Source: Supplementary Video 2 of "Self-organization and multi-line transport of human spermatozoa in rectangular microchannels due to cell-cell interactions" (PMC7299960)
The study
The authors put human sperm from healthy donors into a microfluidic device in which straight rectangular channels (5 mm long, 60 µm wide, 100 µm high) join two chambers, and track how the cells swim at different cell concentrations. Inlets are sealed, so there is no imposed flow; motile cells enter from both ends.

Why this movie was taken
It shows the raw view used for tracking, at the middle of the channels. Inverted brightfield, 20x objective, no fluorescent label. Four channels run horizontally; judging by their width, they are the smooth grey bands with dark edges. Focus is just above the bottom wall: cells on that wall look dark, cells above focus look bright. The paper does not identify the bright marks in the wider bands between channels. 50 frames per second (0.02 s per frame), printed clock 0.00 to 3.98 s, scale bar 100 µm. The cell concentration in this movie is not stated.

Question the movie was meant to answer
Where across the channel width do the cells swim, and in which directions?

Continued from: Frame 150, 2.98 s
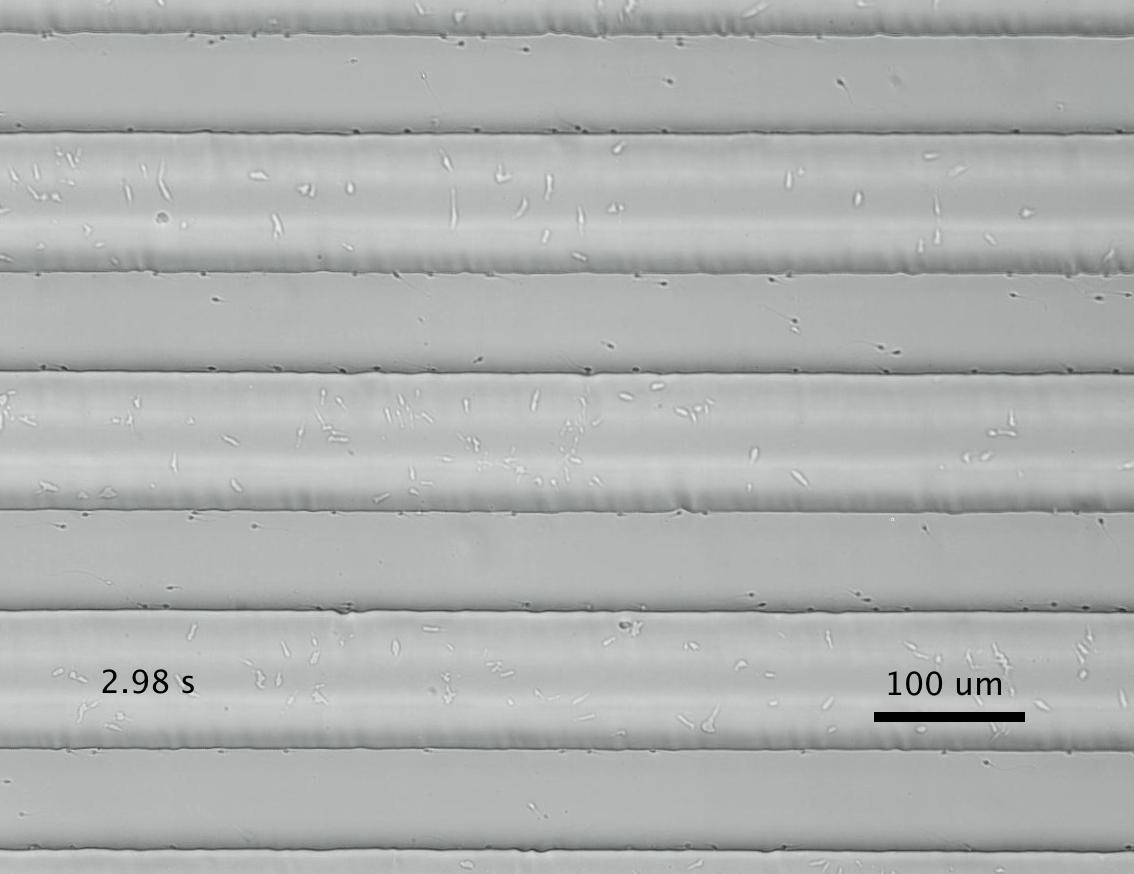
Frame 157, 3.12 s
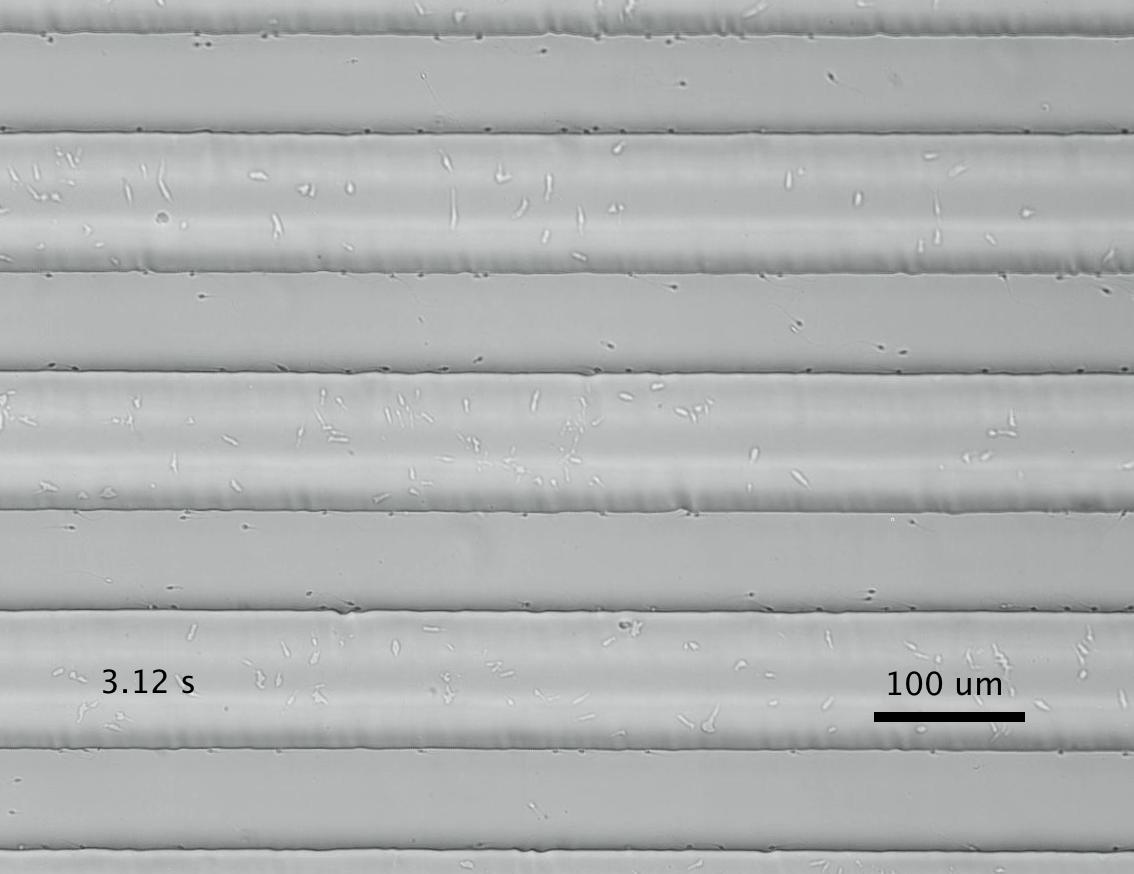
The sperm hold their lanes, and cells a few micrometres off a wall again escape the rule that most wall-hugging cells obey. In the second channel the probable test cell goes rightward at about 55 µm/s, roughly 7–10 µm off the upper wall. It has now run alongside that wall for about 2 s without joining the lane or leaving it; the micrometre or two it shifts inward here is within ordinary head swing. A cell can evidently follow a wall at a small distance, in the wrong direction, if it never makes close contact.

Leftward cells in the upper three channels still angle toward upper walls at about 60–70 µm/s. One in the third channel closes to about 6 µm, while that channel's stalled recruit keeps its 40 µm/s and stays about 10 µm inside, so forward swimming alone does not bring it in.

On the third channel's lower wall, a follower gains on its leader (about 50 versus 38 µm/s), reversing the last trend; the gap probably fluctuates with beating and head swing. On the bottom channel's upper wall, cells run left at about 40 µm/s.

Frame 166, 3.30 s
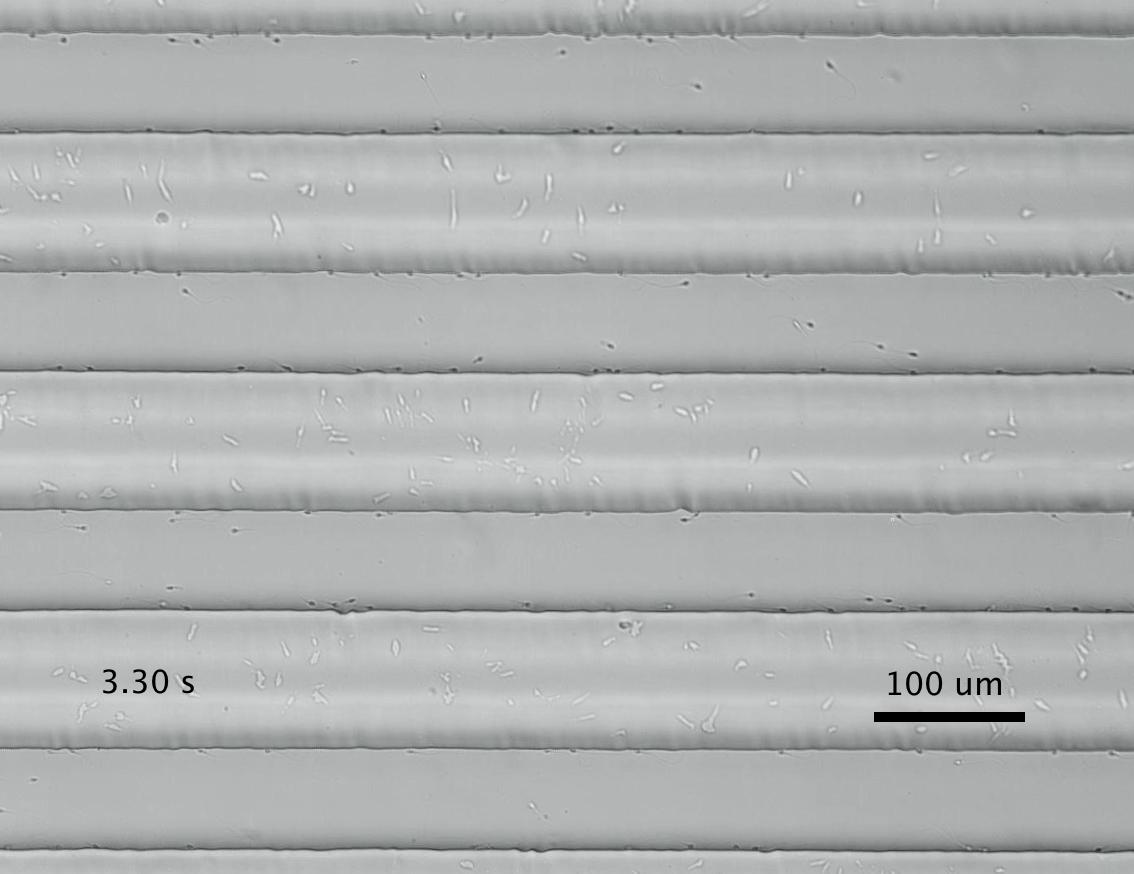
The sperm meet two kinds of obstruction on the walls. At a bump in the third channel's lower wall, rightward cells stream past, one covering roughly 9–10 µm. But one head that had run along this wall now hangs about 4–5 µm inside it, just past the bump, hardly advancing. The irregularity seems to have tipped it off the corner, so uneven walls can loosen a cell's hold. On the second channel's lower wall, a leftward cell running against the lane meets rightward cells almost head to head.

In the third channel, a leftward recruit comes within a few micrometres of the upper wall at about 55 µm/s, its tail trailing into the channel, another arrival that fits the lane.

The second channel's probable test cell continues rightward at about 40–50 µm/s some 8 µm from the upper wall. In the top channel, the cell that earlier left the lower wall now heads almost straight for the upper wall at about 25–35 µm/s. At 2.6 s it was swimming mostly along the channel, so it has bent to its right. Which way it turns on contact would test handedness better than shallow approaches.

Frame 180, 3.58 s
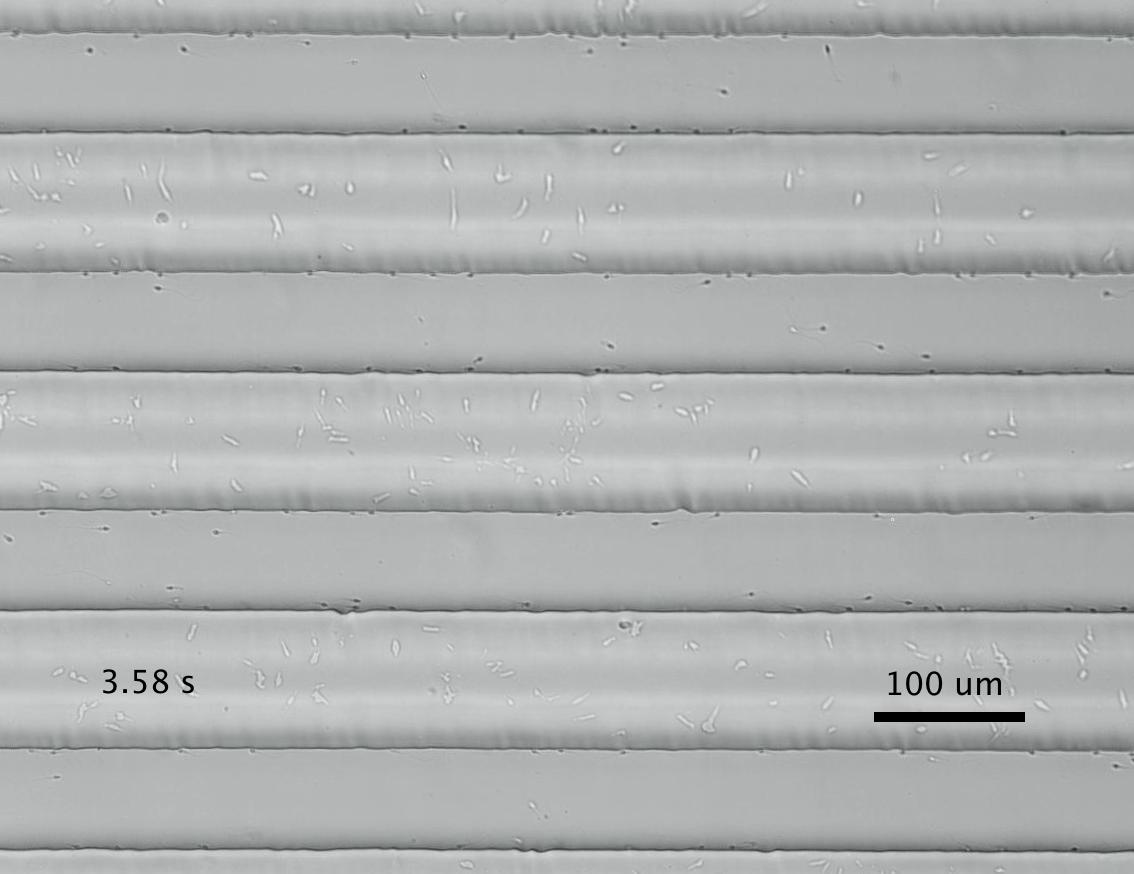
The sperm keep their lanes, and a good test of handedness is about to happen. In the top channel, the cell heading almost straight for the upper wall covers about 10 µm at 35–40 µm/s and is still roughly 10 µm short. This earlier wall-leaver set off leftward along the channel and has turned to its right by tens of degrees to reach this heading, which is what weak chiral steering would give.

Shallower swimmers keep to the earlier pairing. The rightward cell that left the top channel's upper wall near 0.8 s still angles toward the lower wall at about 65 µm/s, some 25 µm away, and a leftward cell in the second channel edges to about 9 µm from its upper wall at 60–65 µm/s. The probable test cell continues rightward against that lane.

On the second channel's lower wall, the wrong-way leftward cell slows to about 25 µm/s where it faces the rightward traffic. One opposing cell hardly advances and another fades as it comes off the wall, so head-on meetings can hold up or eject wall cells.

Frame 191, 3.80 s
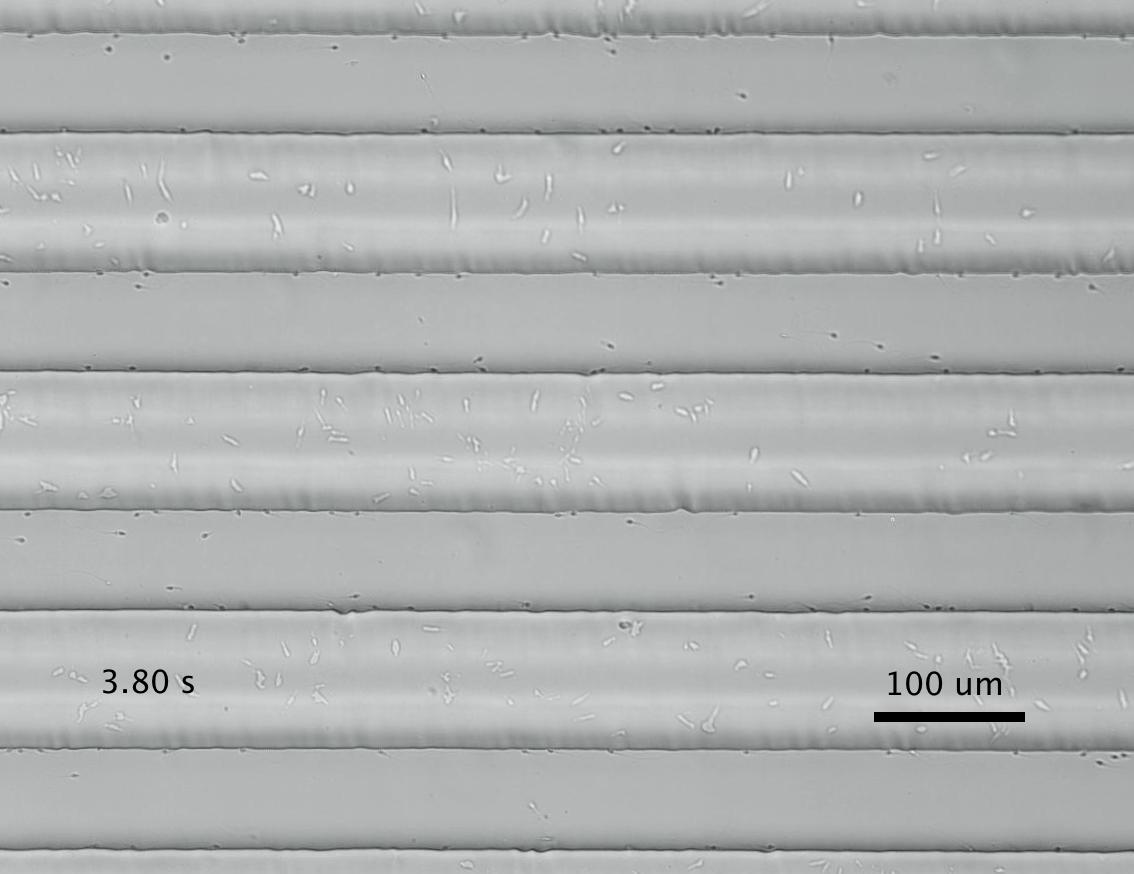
The sperm keep feeding and following the lanes, and the top channel's near-perpendicular swimmer reaches the upper wall. Its head comes up to the wall while its tail still points into the channel, beating side to side, and it makes no progress along the wall. Contact alone has not yet tipped it either way, so the handedness test stays open.

Two other swimmers in that channel show the pairing of heading and wall is a bias. One goes rightward about 10 µm inside the upper wall at roughly 65 µm/s, against that lane; another goes leftward and inward, away from the same wall.

In the second channel, two leftward cells close to about 7–10 µm from the upper wall at 50–65 µm/s, and a rightward cell angles toward the lower wall at about 40 µm/s. The test cell still runs rightward some 8 µm inside the upper wall. On the lower wall, the wrong-way leftward cell passes the rightward cell it had met, and both keep their directions. At the bump in the third channel, the displaced head hangs about 8 µm off the wall while lane cells pass beneath it.

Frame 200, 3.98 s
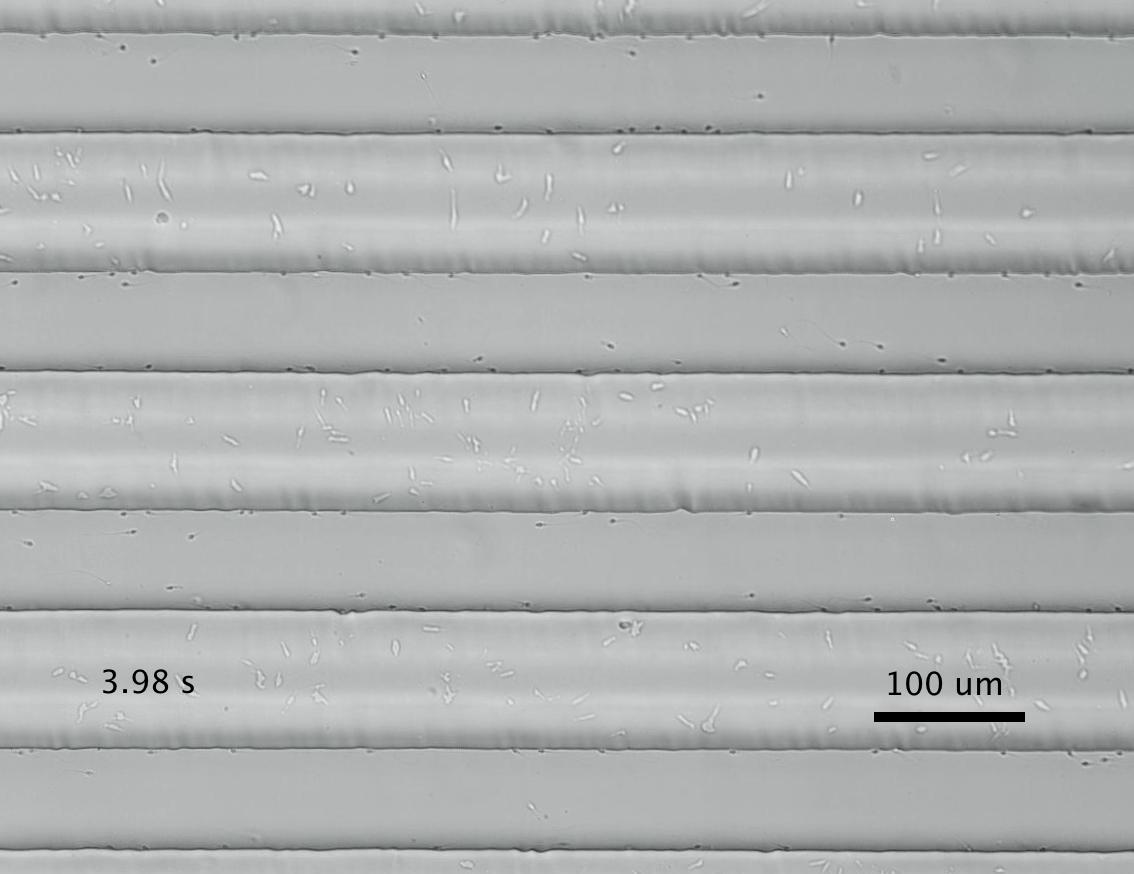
The sperm end the movie with their wall lanes intact, but the order fades within about 10 µm of a wall. In the top channel, three cells near the upper wall swim rightward at roughly 50–75 µm/s, and a leftward one keeps moving inward, away from it. The cell that met that wall almost head-on stays pinned there nose-first, its tail still swinging from side to side, so this handedness test ends undecided.

Elsewhere the lanes hold: on the second channel's lower wall cells advance rightward at about 30–55 µm/s, although the wrong-way cell there continues leftward. Near its upper wall cells go leftward at about 50 µm/s, while the test cell still runs rightward about 8 µm inside. Third-channel interior traffic remains two-way.

Over these four seconds, moving wall-hugging cells swim with the wall on their right as viewed in roughly nine cases out of ten, a strong bias but not a rule. Gentle rightward bending of swimmers, plus corner trapping and alignment on contact, probably explains it, but bias from earlier encounters or entry cannot be excluded.

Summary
Human sperm swim by dynein-driven flagellar bending. At this scale viscosity dominates, so each cell advances only while its tail beats. Surfaces tend to hold swimmers, as in other work, and corners hold them best, as measured for bull sperm [PMC4876399]. From start to end, roughly four in five of the moving in-focus heads lay at the side walls. Wall cells formed two opposing lanes, rightward on lower walls and leftward on upper walls, at about 35–50 µm/s; roughly nine in ten obeyed. Interior cells went both ways, mostly at 45–65 µm/s and some faster.

The lanes exchanged cells with the interior. Oblique swimmers reached walls near 1.6, 1.9, 2.3, 3.0 and 3.3 s, already heading with the lane. Wrong-way cells left the top channel's upper wall (from 0.7 s) and its lower wall (from 1.7 s). Two cells met walls nearly head-on: one in the third channel (2.1 s) was pinned briefly and then tipped into the leftward lane; the other, in the top channel (3.8 s), was still pinned at the end. A bump and a head-on meeting each held up or displaced wall cells. Stationary heads, and opposing lanes within one channel, argue against bulk drift.

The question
The movie answers this largely. Sperm at the floor's focal level concentrate along both side walls, with a sparser population between them. Travel is mainly along the channel, in both directions. At 0.4, 2.0 and 3.6 s, moving cells on upper walls went left rather than right by 37–49 to 7, and those on lower walls right rather than left by 40–42 to 0–5. Interior traffic is nearly balanced, but of 37 clearly oblique interior tracks, 32 headed toward the wall whose lane matches their direction. The bias fades within about 10 µm of a wall, where one rightward cell ran beside the second channel's upper wall for about 3 s without joining its lane.

Cells high in the 100 µm deep channel are poorly sampled, and the concentration here is unstated. In the study's two other movies, the more crowded one shows the same lane bias, somewhat weaker, while the sparser one shows none among about 20 wall cells. Three movies are too few to say that density causes this.

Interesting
1. Wall cells share a handedness. Of 21 interior tracks longer than about 1 s, 16 bent to the right as viewed, by about 9° per second on average, which could steer cells into matching lanes. The flagellar beat of human sperm is known to be chiral at low viscosity [PMC4031982]. I am confident of the bias and moderately confident of the steering, since some tracks bent left. The third channel's head-on cell made its last turn to the left, so wall contact also aligns cells. Tracking cells on an open floor and then on the ceiling would test it, because chiral steering should reverse as viewed from below. Image orientation must be checked first.

2. Wall cells are slower than interior cells, about 43 against 57 µm/s (medians). Extra drag in corners could explain this, or weaker cells could accumulate there. Following the same cell before and after arrival, with beat frequency, would separate the two.

3. Two leftward cells swam side by side at matched pace, about 8 µm apart (0.3–1.1 s, at the second channel's upper wall), before separating. Hydrodynamic coupling is possible, but confidence is low because similar cells would look alike. High-speed imaging of flagellar phase, compared with randomly paired cells, would test it.

